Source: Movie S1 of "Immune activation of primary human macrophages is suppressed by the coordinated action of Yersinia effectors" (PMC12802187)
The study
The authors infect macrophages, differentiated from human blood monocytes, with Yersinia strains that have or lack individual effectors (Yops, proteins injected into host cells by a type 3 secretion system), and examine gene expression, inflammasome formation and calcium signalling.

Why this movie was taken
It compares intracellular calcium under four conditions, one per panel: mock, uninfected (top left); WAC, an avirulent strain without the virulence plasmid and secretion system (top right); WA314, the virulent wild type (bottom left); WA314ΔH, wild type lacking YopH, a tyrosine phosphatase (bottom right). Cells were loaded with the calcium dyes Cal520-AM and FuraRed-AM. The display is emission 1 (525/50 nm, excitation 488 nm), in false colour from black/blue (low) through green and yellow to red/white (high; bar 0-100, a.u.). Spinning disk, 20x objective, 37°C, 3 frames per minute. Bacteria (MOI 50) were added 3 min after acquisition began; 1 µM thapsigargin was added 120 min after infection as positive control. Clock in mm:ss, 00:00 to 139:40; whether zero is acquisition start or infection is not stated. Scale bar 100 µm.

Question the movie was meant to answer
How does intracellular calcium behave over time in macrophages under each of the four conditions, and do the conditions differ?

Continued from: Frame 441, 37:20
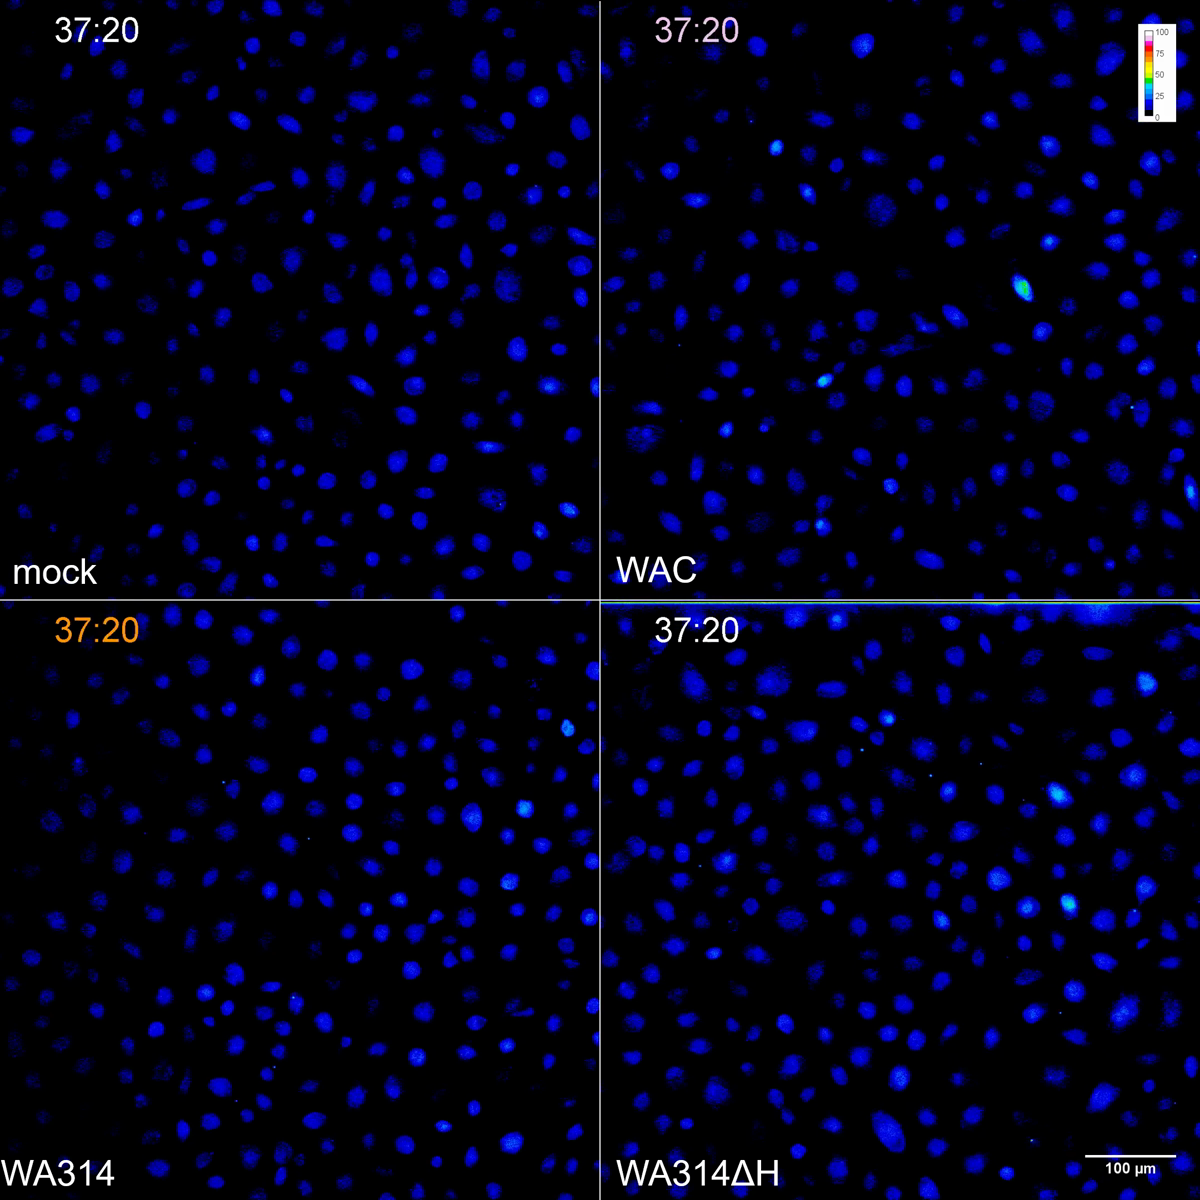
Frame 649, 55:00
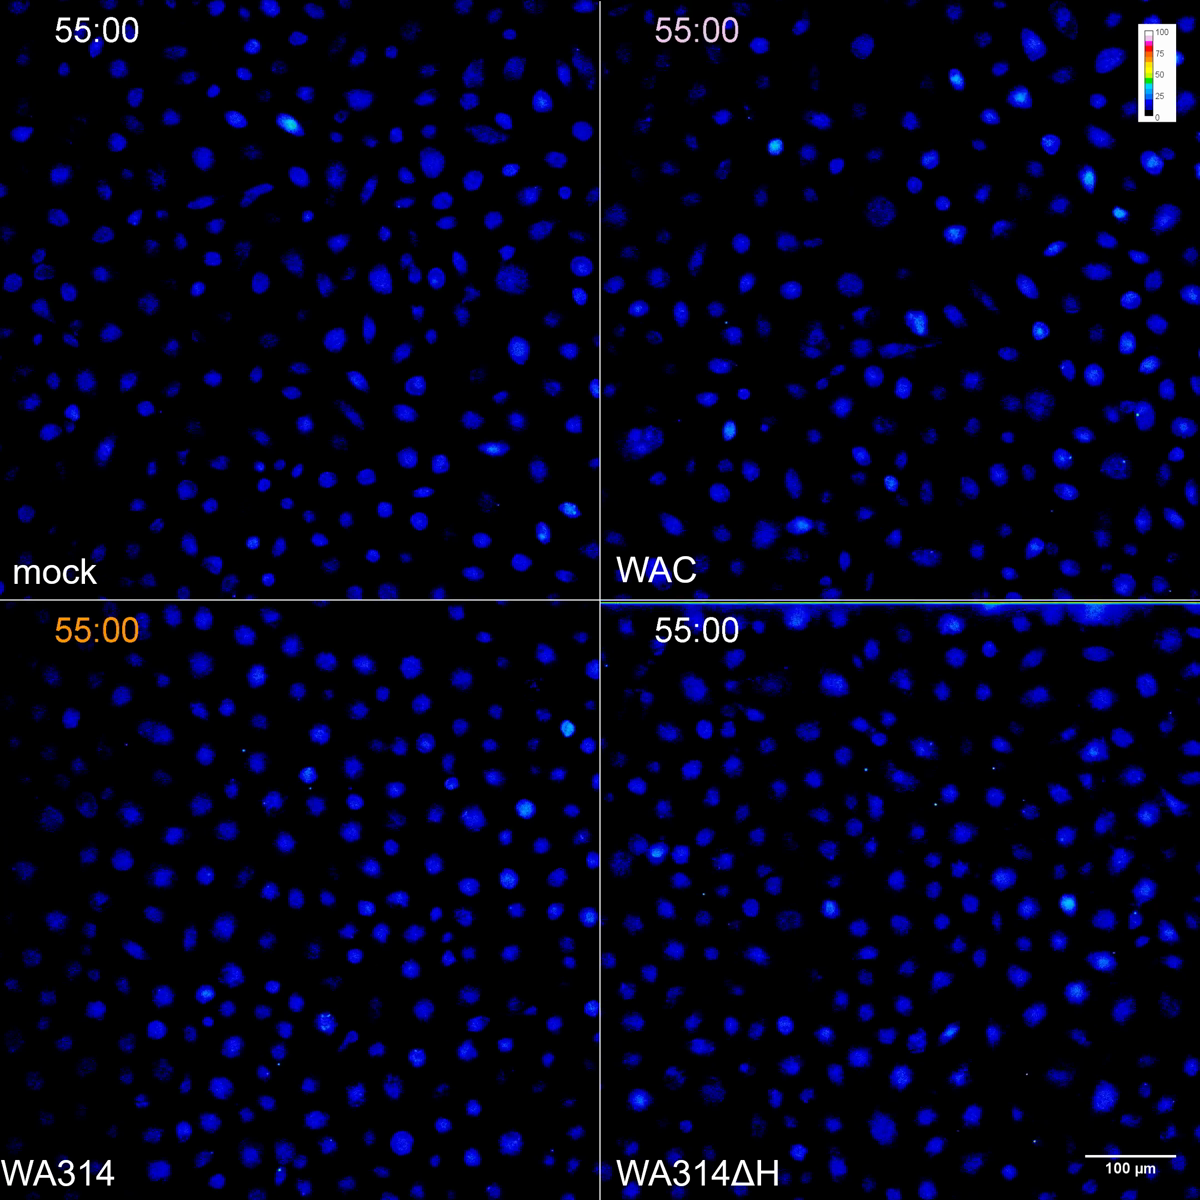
Macrophages exposed to WAC or WA314ΔH keep firing without synchrony about 52 minutes after the planned addition, while WA314 cells have become almost completely silent. Since 37:20 WAC cells give about 14 and WA314ΔH cells about 12 new rises per 100 cells per minute, against five to six in mock. WA314 shows only four rises in its whole field. Its brightest cells stay steadily bright, so dye loading or high resting calcium explains them better than firing.

The WAC cell at mid-scale at 37:20 dims by 43:20 and is raised again at 49:00, while a neighbour is at baseline at 40:20 and raised at 43:20. The stores in these cells probably refill between IP3-driven releases, though looks about three minutes apart cannot give the true rhythm. Since WAC lacks the injection system, Yops are not required.

WA314ΔH cells hold their raised activity rather than losing it: about 19 are raised at 43:20, fewer at 46:00 and 49:00, and about 14 again at 52:00 and now, with one cell passing mid-scale at 42:20. The other injected Yops therefore do not prevent these releases, which makes YopH the likeliest cause of the WA314 silence. Mock cells also fire at 52:00 and now, but at less than half the ΔH rate.

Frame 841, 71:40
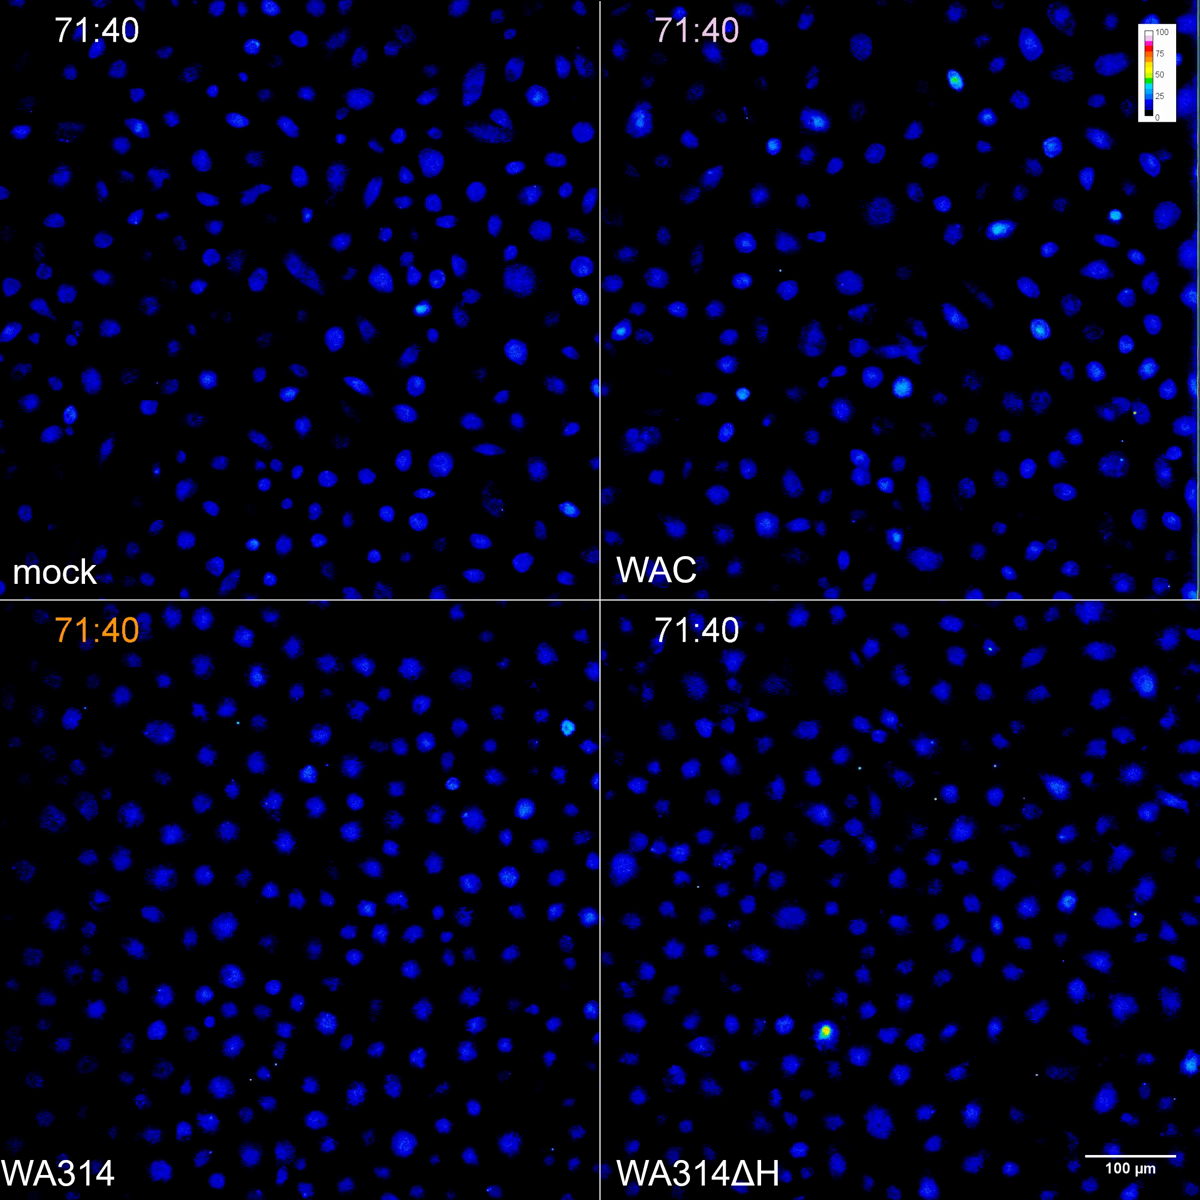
Macrophages exposed to WAC now show the most persistent activity, about 69 minutes after the planned addition. They give about 17 new rises per 100 cells per minute since 55:00, in changing combinations, and one approaches mid-scale now. Another is raised at 63:20, at baseline at 66:00 and raised again at 68:40, consistent with store refilling and renewed release. Sensing of bacterial surface molecules without Yops probably sustains this.

WA314ΔH cells keep firing at about 12 per 100 cells per minute, more than twice the mock rate. Ten are raised at 58:00. One is raised at 55:00, low at 58:00 and raised again at 60:40 to 63:20 before fading. A single cell climbs over about a minute to near mid-scale or above now while its neighbours stay low. Loss of YopH therefore permits strong single-cell responses without, so far, recruiting the population.

WA314 cells are the quietest: the same bright cells persist, with only one new rise. They also barely move, shifting about 1 µm in ten minutes, while mock and WAC cells typically shift about twice as far or change shape. This fits injected Yops disabling the cytoskeleton, as known from other work, alongside YopH damping calcium signalling. Mock still fires, with one cell raised at 60:40 to 63:20 and another now.

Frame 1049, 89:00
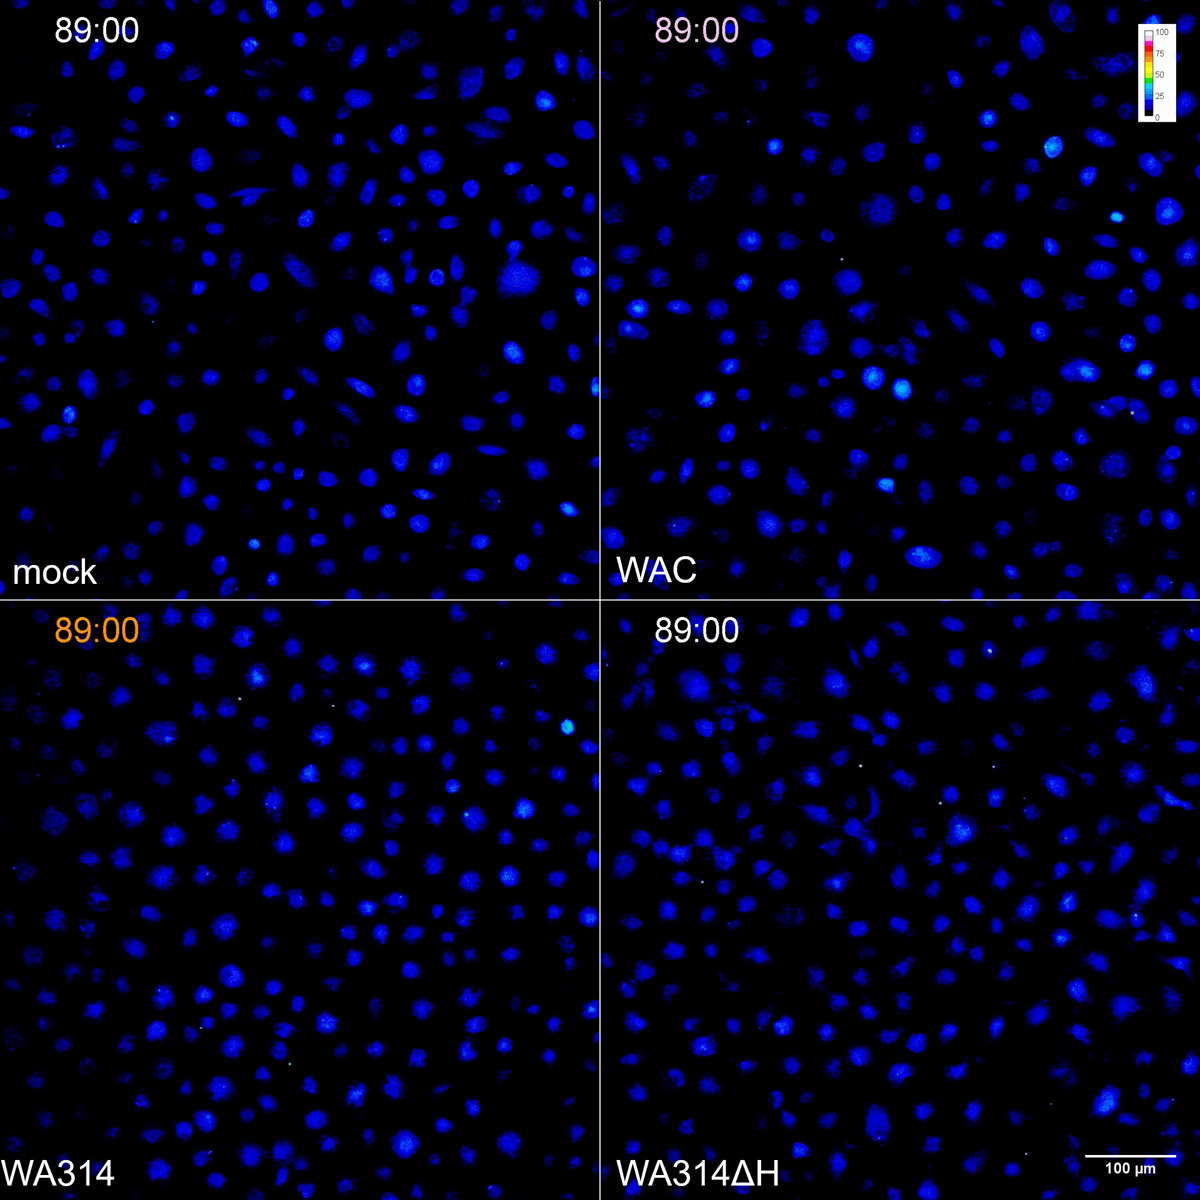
Macrophages exposed to WAC keep firing singly about 86 minutes after the planned addition, at about 18 new rises per 100 cells per minute. One approaches mid-scale at 74:40 and is low by 77:20. A persistent responder dims around 77:20, then is raised again from 83:20 to now, when its neighbour is raised too, probably reflecting renewed ER release. A steadily bright small cell also peaks at 83:40 and 86:20 and then eases, so a high resting signal does not exclude firing.

WA314ΔH activity is declining. Its cells average about seven new rises per 100 cells per minute since 71:40, down from 12, against five to six in mock. They fire in bouts: the strong responder at 71:40 has recovered by 74:40, when almost no cell is raised, about 14 rise at 77:20, and only a few are modestly raised now. A second limit, from other Yops or receptor desensitisation, may be taking over. WA314 cells remain almost unchanging.

Most ΔH cells hold their positions, moving only slightly more than WA314 cells, yet still fire. WAC cells have also slowed to nearly the same extent while firing most. Immobility therefore does not by itself silence calcium, which is consistent with a separate YopH effect in WA314.

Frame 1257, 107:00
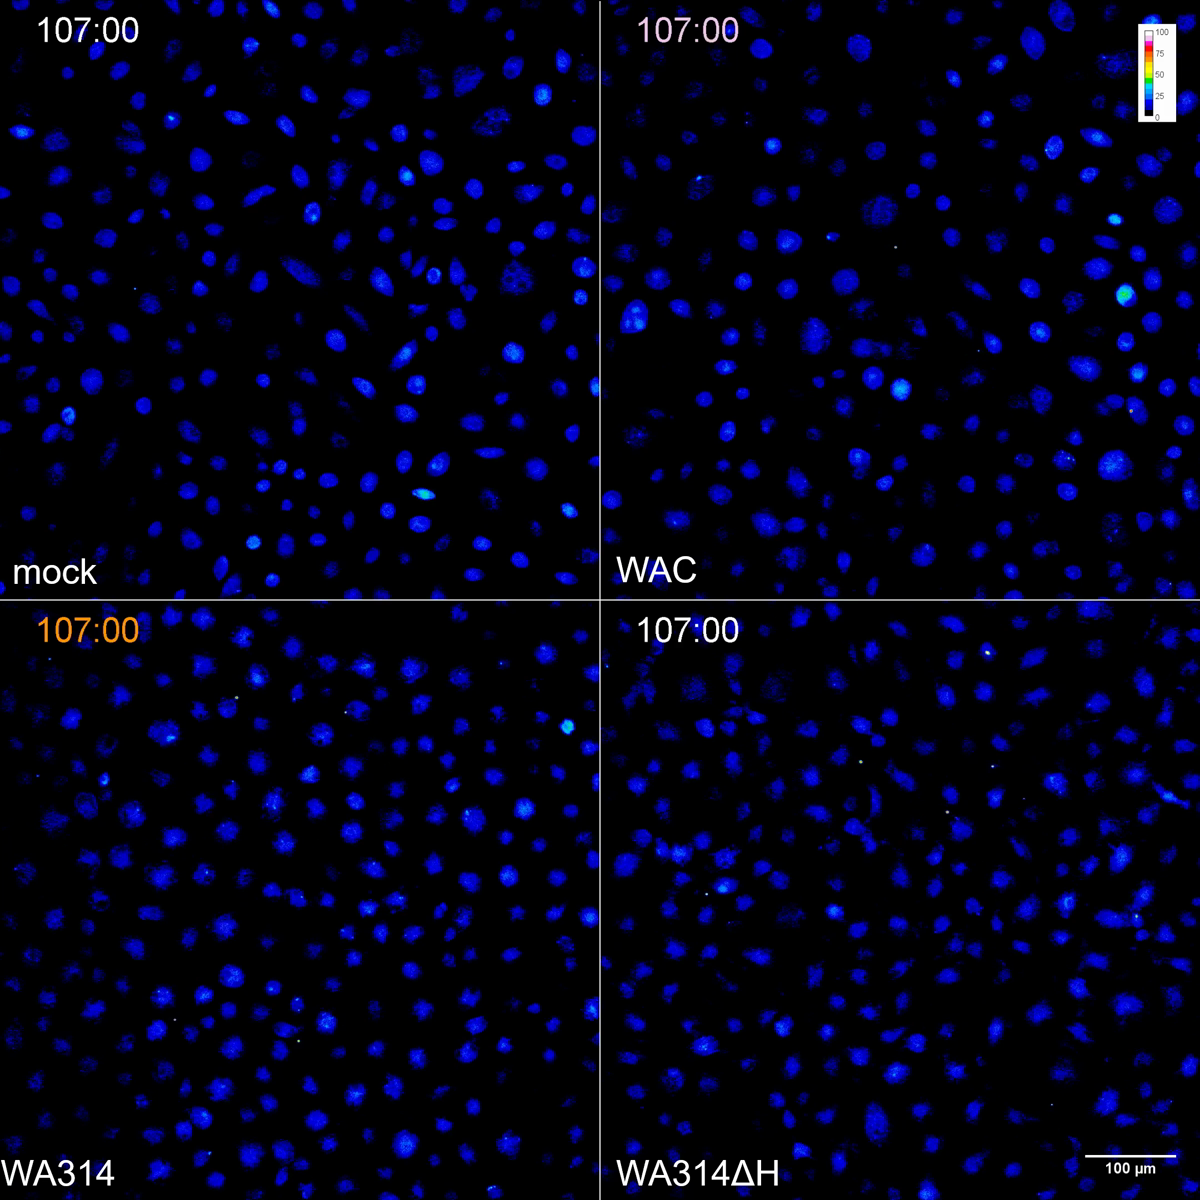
Macrophages exposed to WAC still release calcium cell by cell about 104 minutes after the planned addition, at about 15 new rises per 100 cells per minute. One passes mid-scale at 104:00 and is nearly recovered by 107:00, when another reaches about mid-scale. The small bright cell peaks at 95:00 and 104:00 and is lower at 101:20 and now, while the persistent responder falls near its resting level by 98:00 and rises again now, its former partner staying low. Neighbours thus fire independently, with stores still releasable after more than an hour and a half.

WA314ΔH cells are quieting. They average six new rises per 100 cells per minute since 89:00, still slightly above mock at four, but after 101:20 only two to four are raised at a look, no more than in mock. The earlier ΔH excess was real but is now nearly gone, so loss of YopH restores firing only for a time. Other Yops, or receptor desensitisation, may be limiting the response.

WA314 remains almost unchanging, with no new rise detected. Whether the quiet cells still hold releasable calcium awaits thapsigargin.

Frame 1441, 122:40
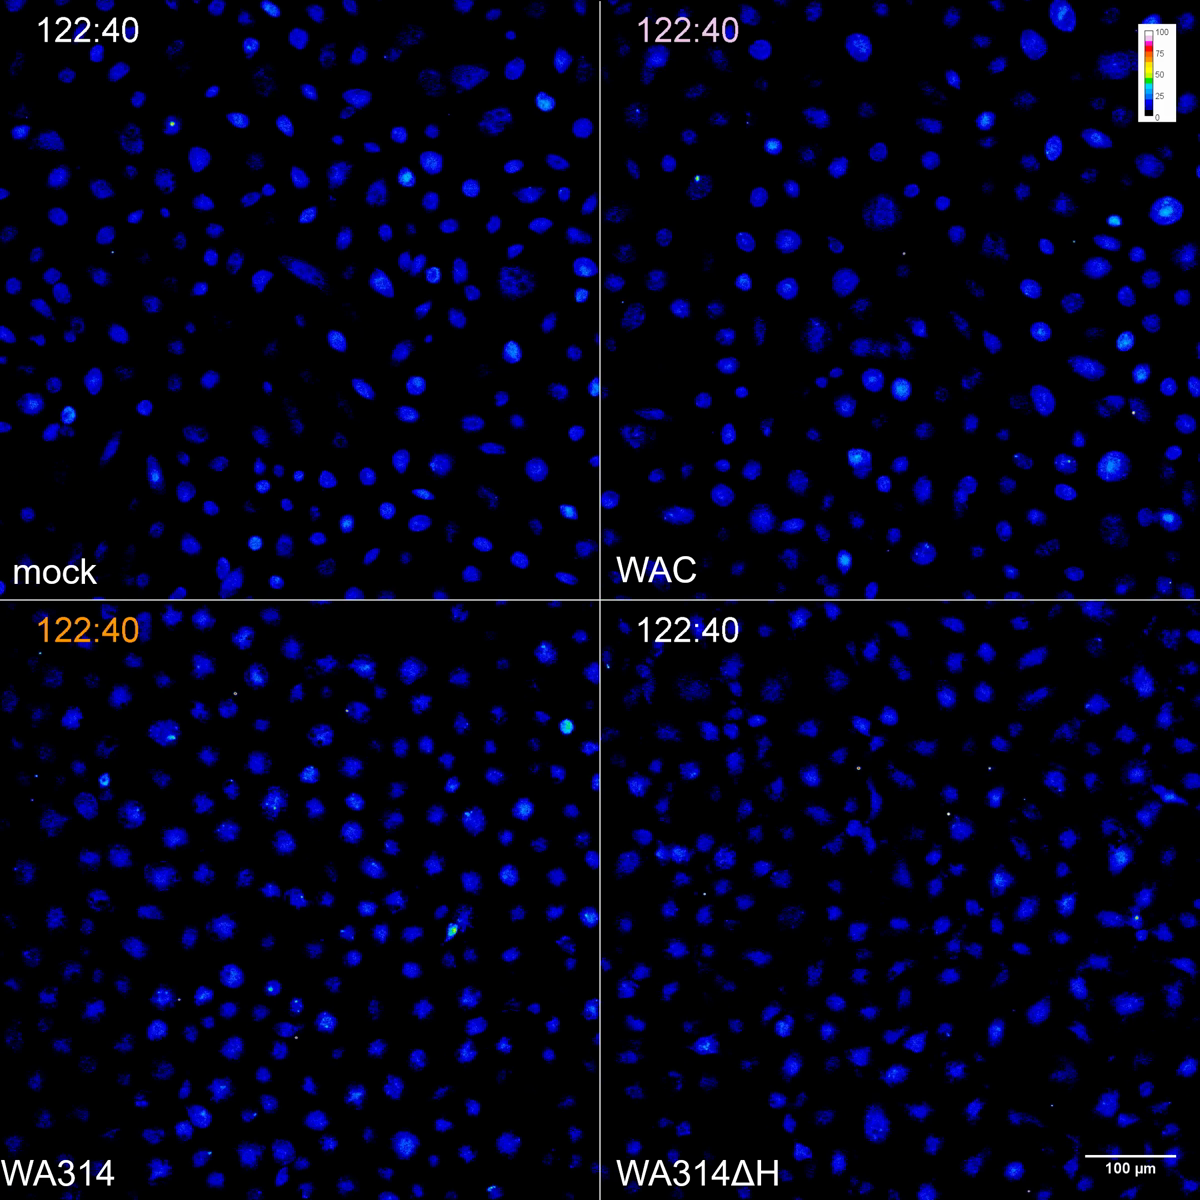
Macrophages exposed to WAC still fire strongly about two hours after the planned addition, so their stores remain releasable and their pumps effective. Most rises are brief, but one cell jumps from near baseline to the top of the scale within 20 s at 109:00, is still at about half scale two minutes later and recovers by about 113:00, so release or entry in single cells can be large and prolonged. The persistent responder dims, is raised at 117:40, dims at 120:00 and rises again now. Several others are modestly raised, without synchrony.

WA314ΔH cells now fire no more often than mock, each giving about four new rises per 100 cells per minute against about 15 in WAC, and are nearly all quiet by 122:40. The ΔH excess has therefore ended. WA314 stays almost unchanging, except for a small bright body beside mottled remnants that brightens steadily from about 119:00 to now. This may be a dying cell losing calcium control rather than signalling.

No population has risen together by 122:40. Thapsigargin usually acts within minutes, so this favours a clock started at acquisition, with addition due around 123:00.

